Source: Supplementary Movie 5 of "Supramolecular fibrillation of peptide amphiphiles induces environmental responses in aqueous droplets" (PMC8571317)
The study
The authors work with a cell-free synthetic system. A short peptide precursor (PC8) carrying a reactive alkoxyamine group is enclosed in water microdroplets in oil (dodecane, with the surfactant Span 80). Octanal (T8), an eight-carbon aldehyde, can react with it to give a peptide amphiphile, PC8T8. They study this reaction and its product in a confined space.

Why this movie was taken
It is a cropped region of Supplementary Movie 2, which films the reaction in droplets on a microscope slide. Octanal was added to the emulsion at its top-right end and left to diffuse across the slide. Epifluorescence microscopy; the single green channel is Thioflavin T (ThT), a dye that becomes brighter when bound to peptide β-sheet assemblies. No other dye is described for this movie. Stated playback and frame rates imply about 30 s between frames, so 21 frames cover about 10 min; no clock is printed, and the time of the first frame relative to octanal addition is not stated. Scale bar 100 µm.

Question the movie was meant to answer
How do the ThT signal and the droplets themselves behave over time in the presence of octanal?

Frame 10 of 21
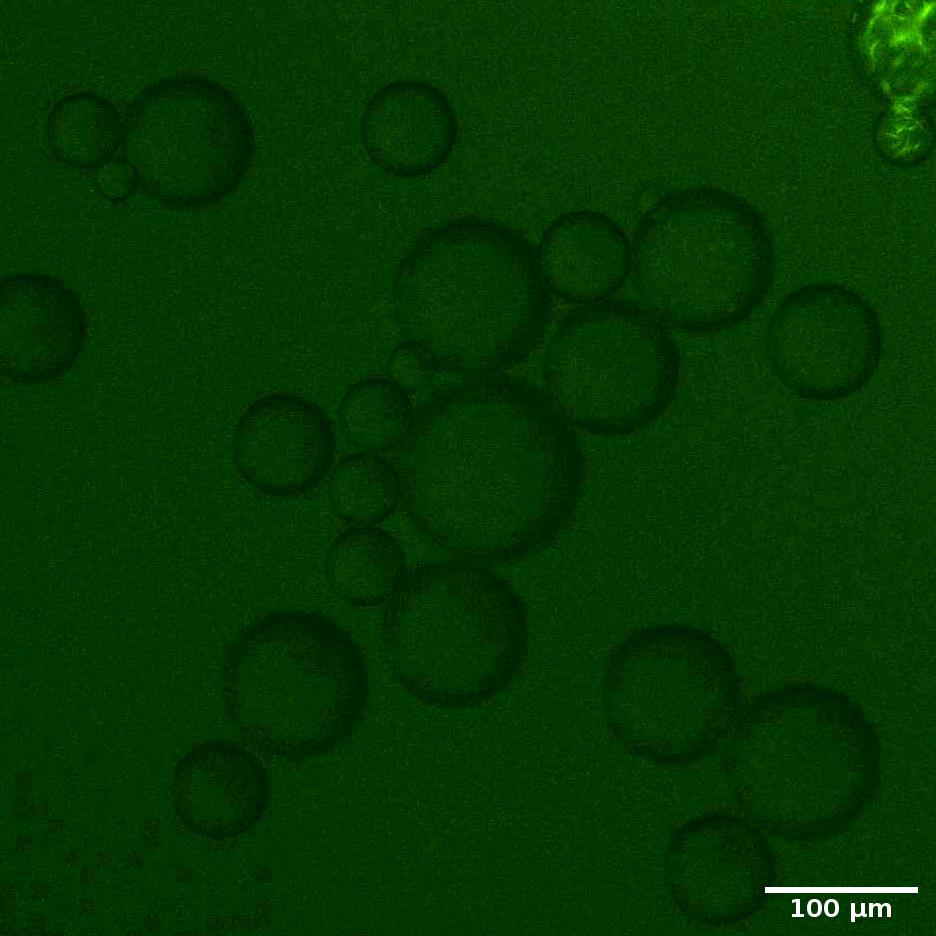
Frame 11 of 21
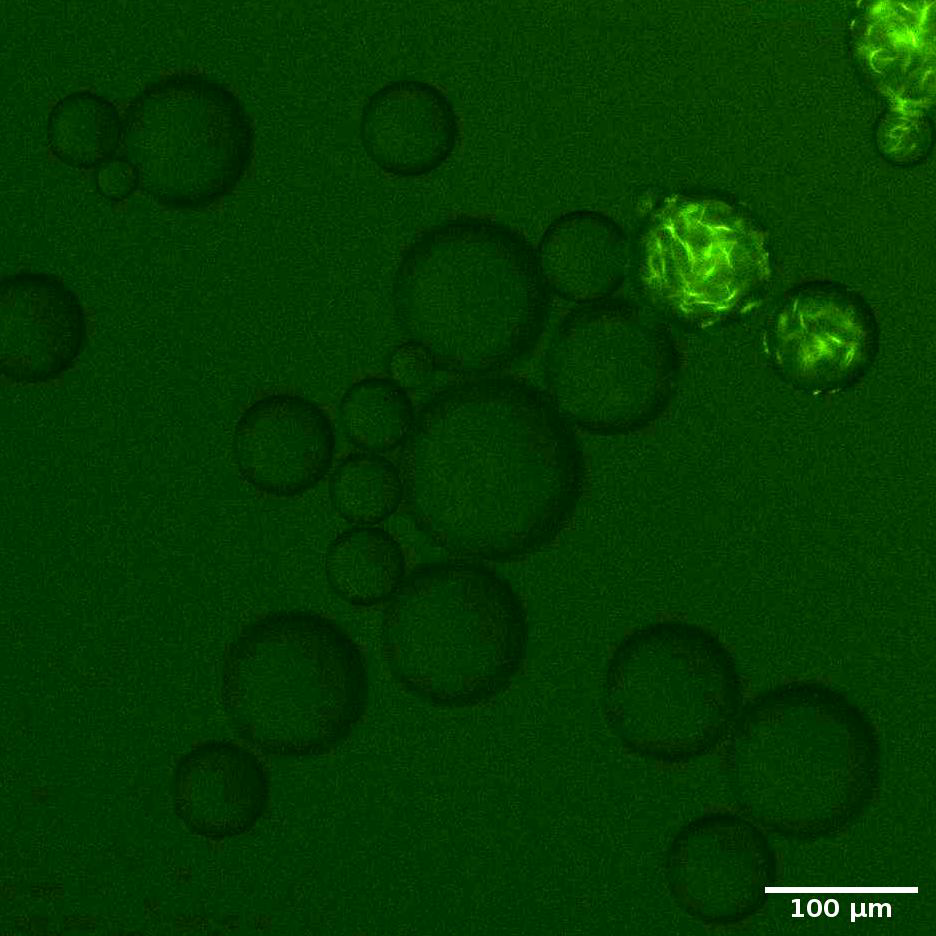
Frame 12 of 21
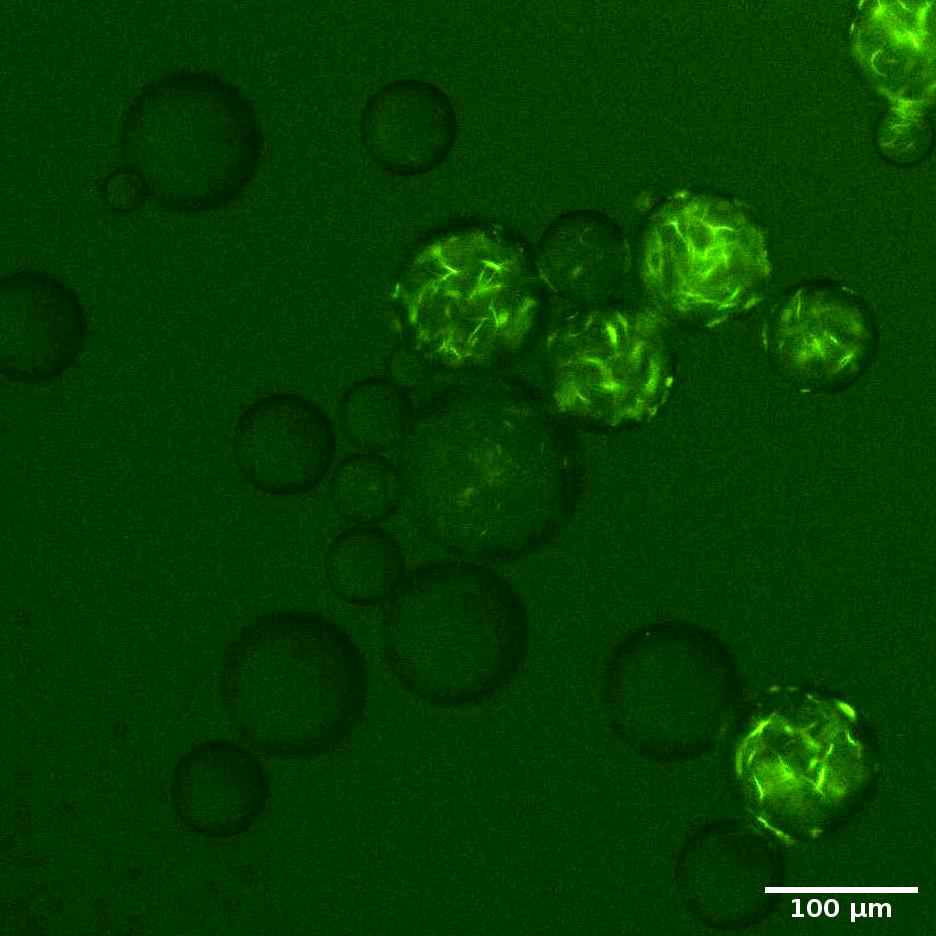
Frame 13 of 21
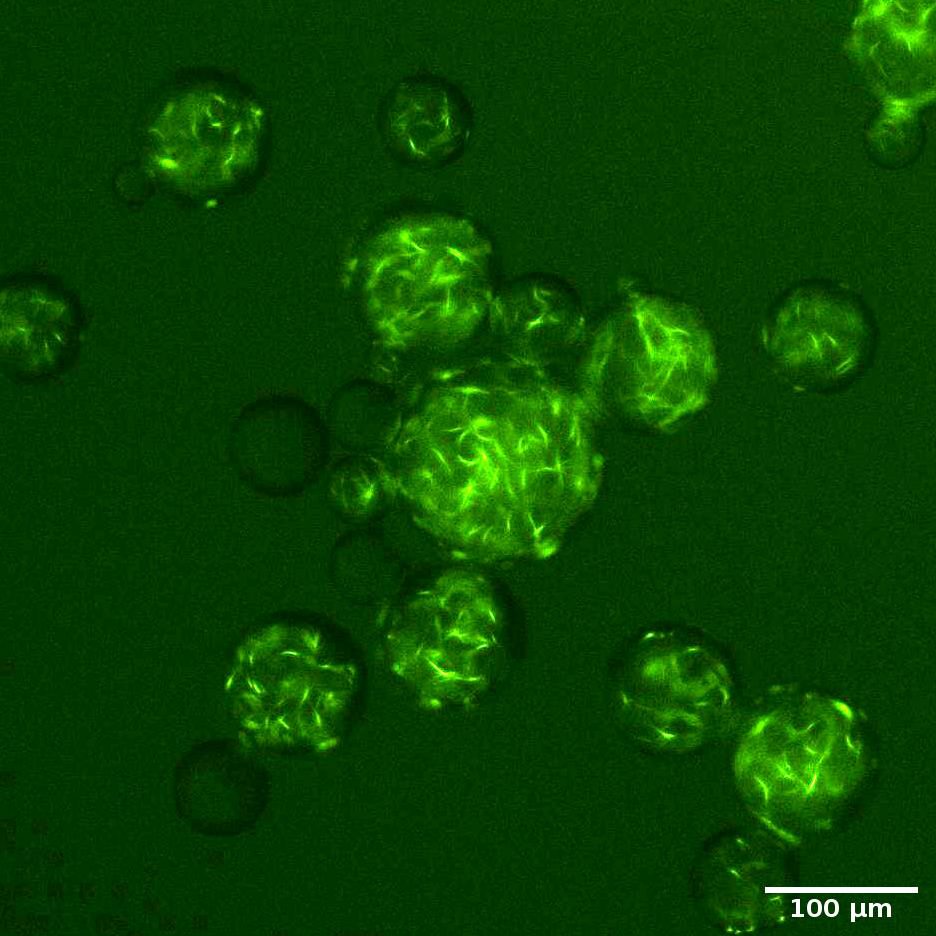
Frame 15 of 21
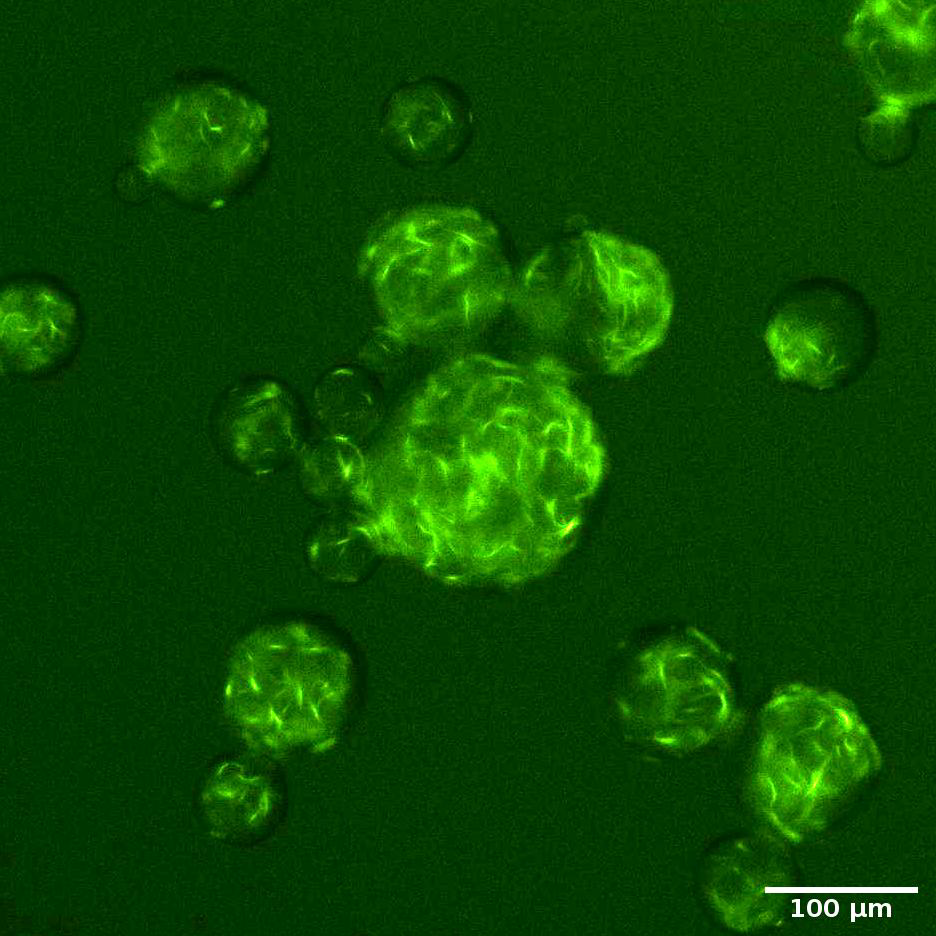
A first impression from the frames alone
Late-lighting droplets lie mostly behind the cluster, as if it casts an octanal shadow. Seen: in frame 13 the droplet left of the cluster (about 65 µm) and several small ones on its far flank are dark, while the left-edge droplet, similar in size and farther from the source, is lit, as are the isolated upper droplets. The scale-bar droplet, with open oil toward the source, lights early at frame 12. Inference: reacting droplets are octanal sinks and may deplete the oil behind them. This explains delays the notes assigned to size. The large lower-left droplet and one small droplet in the lee that light by frame 13 are exceptions, so size or chance nucleation may also act.

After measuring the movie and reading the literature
Late droplets behind a cluster: no general shadow
Three of six droplets behind one cluster light about 30 seconds late, but so do 4 of 24 droplets with nothing in front of them and only 1 of 12 behind other clusters, so the movie does not show that the cluster casts an octanal shadow.

The tests that would decide the cause, measuring octanal or replacing the cluster with inert droplets, cannot be run on these movies. The test that could be run, across the parent field, came out against a general shadow.

When octanal spreads through oil, each water droplet suddenly fills with bright peptide fibres. The first reader saw droplets behind a cluster brighten late and proposed that the cluster uses up octanal. The sight is real: in frame 13 four of six lee droplets are dark while the left-edge and isolated upper droplets are lit. Oil background is steady, so this is not an imaging fault. The paper prints the same moment in Supplementary Fig. 8 without remark.

In Movie 2, from which this movie is cropped, I timed 72 droplets. Onset follows a front from the upper right at about 5.5 µm/s, with 0.63 frame (19 s) of scatter and no effect of diameter. Droplets more than 0.9 frame late number 3 of 6 in this lee, 1 of 12 strongly blocked elsewhere, 0 of 30 weakly blocked and 4 of 24 unblocked. Blocking is a borderline predictor overall (p=0.05-0.15) and none once the lee group is removed (250 µm: r=-0.05, p=0.64). A full one-frame shadow would have been detected 98% of the time, half a frame 57%. Movie 6a, the one independent movie measured, shows no effect, but weakly.

Some results lean the other way. The lee is later than its front band (+0.61 frame, post hoc p=0.049), local droplet volume correlates with lag (p=0.015), and a passive-obstruction score does too (p=0.03), though that one vanishes without the lee.

Depletion is unlikely on quantity, by inference. Methods imply roughly 170 mM octanal on average against 1 mM peptide in 8% water (my arithmetic). A two-dimensional model needs about 0.1 mM at the front for a one-frame lag. Octanal at ignition is unknown, so depletion is not excluded. Obstruction alone could give 0.3-0.5 frame in a thin film.

The nearest other paper I opened, on fronts crossing coacervate arrays (PMC6658542), models its gradient without depletion. What remains new is only that three droplets in one lee were late. The best account is a front with ordinary ignition scatter, whose own cause is untested. Equal droplets in patterned arrays, inert clusters and faster frames would settle it.

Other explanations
(1) Octanal depletion by reacting droplets, as proposed: ~7%. The deciding tests (octanal measurement, inert clusters) cannot be run on these files. Methods: 1 mM PC8, water fraction 0.08, 1 µL of 1.74 M octanal into 9 µL emulsion, roughly 170 mM average, about 2,000-fold excess (my arithmetic). A 2D model with assumed rate and diffusion gives lee delays of 23-44 s at 0.1 mM octanal at the front, 3-6 s at 1 mM, ~0.5 s at 10 mM. Local octanal at ignition is unknown, so not excluded.
(2) Passive obstruction, droplets as barriers in a thin oil film: ~18%. Model lee delays 0.3-0.5 frame with shrunken discs, 13-52 s at full size. For: correlates with lag over all 72 droplets (r=0.23, p=0.03). Against: r=0.05, p=0.35 without the lee.
(3) Non-directional crowding: ~8%. For: droplet volume within 100 µm, r=0.30, p=0.015 (planar), r=0.36, p=0.004 (quadratic); p=0.004-0.07 at other radii. Against: neighbour count and contact mostly null; many metrics tried, uncorrected.
(4) Droplet size: rejected as a trend in Movie 2.
(5) Imaging artefact: unlikely; texture appears while oil stays steady.

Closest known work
PMC8571317 (source, opened): same field printed; reports the diffusing front and coalescence, not late lee droplets. Nearest other paper opened: PMC6658542 (by keyword): coacervate arrays transformed in sequence by an advancing near-planar front; its gradient simulations left out reaction-induced depletion. Same: droplets read out a front. Differs: ordered array, other chemistry, no lee effect in passages read. PMC9143811 (opened by keyword): amyloid lag depends on droplet volume and cites an opposite result; here no size trend. PMC5059748 (search hit, not opened). Searches on shielding and depletion gave no match. Left as new: only the unexplained lateness of three droplets in one lee.

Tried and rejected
Size: no effect in Movie 2. Quadratic and radial fronts: same conclusion. Upstream overlap at 150, 250, 400 µm: p 0.05-0.15, gone without the lee group. Over 2,000 µm with a quadratic front, overlap reaches t=2.03, a result for screening that I did not correct for multiple tries. Rotated directions: 240-270° offsets predict more strongly than the source direction at 150 and 250 µm. Joint model: upstream t=1.1-1.6, downstream t=-0.4 to 0.7, a weak lean towards screening. Movie 6a: 115 of 144 circles timed, front recovered, upstream r -0.16 to 0.00; weak because circles were fixed while droplets drift, many were missed, SD 1.6 frames. Tiny or mistracked droplets were dropped from Movie 2; p values ignore spatial autocorrelation; the lee group was chosen after seeing it.

